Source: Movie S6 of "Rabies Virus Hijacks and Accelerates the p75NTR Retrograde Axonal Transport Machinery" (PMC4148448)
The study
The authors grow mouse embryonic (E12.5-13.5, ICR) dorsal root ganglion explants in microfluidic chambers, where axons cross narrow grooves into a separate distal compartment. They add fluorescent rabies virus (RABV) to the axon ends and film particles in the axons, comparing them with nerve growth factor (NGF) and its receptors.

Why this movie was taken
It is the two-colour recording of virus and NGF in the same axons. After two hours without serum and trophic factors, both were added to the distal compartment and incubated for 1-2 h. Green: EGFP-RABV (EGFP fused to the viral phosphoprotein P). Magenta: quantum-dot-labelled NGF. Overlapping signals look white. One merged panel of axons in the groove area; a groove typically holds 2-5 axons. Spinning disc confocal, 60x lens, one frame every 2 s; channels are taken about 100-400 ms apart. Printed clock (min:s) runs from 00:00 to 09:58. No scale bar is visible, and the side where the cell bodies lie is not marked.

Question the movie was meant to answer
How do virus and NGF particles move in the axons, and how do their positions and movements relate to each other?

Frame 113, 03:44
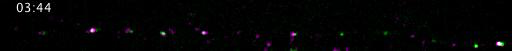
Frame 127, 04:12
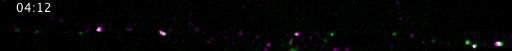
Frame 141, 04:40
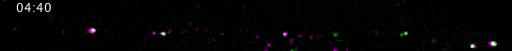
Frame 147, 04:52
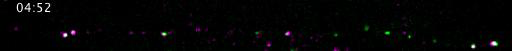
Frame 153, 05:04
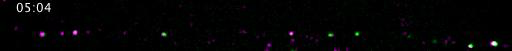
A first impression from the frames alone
A double-labelled carrier runs on as NGF only, leaving a faint virus spot at its resting site. Seen: the mid-axon carrier shows NGF and weaker virus during its long rest (03:42–05:58). Once it runs (by 06:14) and again when resolved from its neighbours (06:50 onward), it is NGF without clear virus. A faint virus spot stays near the old site and persists for minutes. Inference: either virus and NGF were separate carriers sharing a spot, or one carrier released its virus partway along the axon. Sorting away from a signalling endosome in the shaft would be unexpected for cargo thought to stay together until the cell body. Two unresolved particles is the simpler reading.

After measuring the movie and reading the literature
NGF carrier drops its rabies virus mid-axon
In one filmed nerve fibre, a rabies virus spot and nerve growth factor moved as one for over two minutes, then the growth factor ran on and left the virus behind; the same carrier had already left another virus spot earlier.

The source paper treats rabies virus and NGF that overlap as cargo of one compartment. The first reader saw one double-labelled carrier run on as NGF alone. That event is real, but it rests on one carrier in one movie.

The two signals arrive together at 03:42, shuttle back and forth, and part at 06:08. As NGF leaves, its green peak falls from about 160 to about 50 while NGF stays bright. The virus signal remains at the old site: about 1,000 flux units on the carrier, about 1,000 left behind, about 100 there beforehand. Frames 185-186 resolve the two spots.

The reader thought two unresolved particles the simpler reading. That is half right. Chance overlap is unlikely for most of the rest: steps correlate at 0.92 and the pair shares a 16-pixel shuttle, although for the smallest steps the correlation is only 0.61. Shortly before the split the virus lies about 2.5 pixels to one side while still moving with NGF; five reference spots never do this. NGF spreads out at the same moment, so coupled separate vesicles and one stretching, dividing endosome both remain open. Only a membrane or p75NTR label could decide, and that cannot be run here.

The reader missed that the same carrier had earlier left another virus spot at x=342, its virus signal dropping from about two units to one. Before that it passed a waiting virus that vanished as its own signal rose; this pickup is less secure because the inbound signal was crowded.

How common is this? I could not get a rate. A linker found 36 co-moving track pairs, flagged 13 and recovered both known drops, but of the other 11 those viewed were crossings or ambiguous, and four were not inspected. Later bright spots tentatively matched to this NGF body carry a faint green signal, so complete loss of virus is not proven.

The paper neither reports nor plots virus parting from NGF. Its Movie S9 reports the same kind of event for the receptor: the virus pauses after p75NTR leaves, and the frames agree. Passages in three related papers show no such parting, within open papers only. What is left as new is modest: the ligand too can part from the virus mid-axon, and one carrier lost virus twice. The mechanism is inference.

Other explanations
1. One endosome stretches and divides, sorting virus from NGF (about 0.35). For: co-movement, NGF peak dip with constant flux in 177-180, unit-sized loss. Against: the pickup would also require fusion. Not separable from the leading view here.
2. Unrelated particles, same or neighbouring axon, overlapping by chance (about 0.10). For: 2-5 axons per groove; many stationary green spots and crossings; small-step correlation only 0.61. Against: the site was empty beforehand, they arrived together and shared a 16 px shuttle.
3. Bleaching, focus or bleed-through (about 0.03). Against: the green is found in full at the old site; NGF holds.
4. Channel lag (about 0.02). Explains 2-3 px offsets during runs, not offset when nearly still, nor lasting separation.

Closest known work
Nearest: PMC4148448 (source, opened). Movie S9: RABV stationary until p75NTR arrives, pausing again after it leaves. Same virus, axon type and kind of event. Left as new: the partner that leaves is NGF, shown with flux accounting, and one carrier loses virus twice.
PMC6070286 (passages opened): RABV P-mCherry in SCG axons; states release mainly in the cell body; no ligand separation in passages read.
PMC2677547 (passages opened): CAV-2 co-transported with tetanus toxin fragment, over 85%; no splitting event in passages read.
PMC4735336 (passages opened): NGF and proNGF transport in DRG axons; no parting of labels in passages read.
Abstracts only, not opened: PMC3091875 (tubular endosome fission triggers movement), PMC5811214, PMC6385319.

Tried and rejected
Duplicate frames: none. Pre-existing green at the resting site: absent. Reading the flux rise at frame 81 as a pickup: rejected, the carrier was crossing a stationary green spot near x=375; a gain is accepted only from frame 88. A second carrier at frames 103-110 that seems to swap virus: not clean, not counted. Taking the 13 of 36 automatic flags as a split rate: rejected after inspection. S7 and S8: crowding.

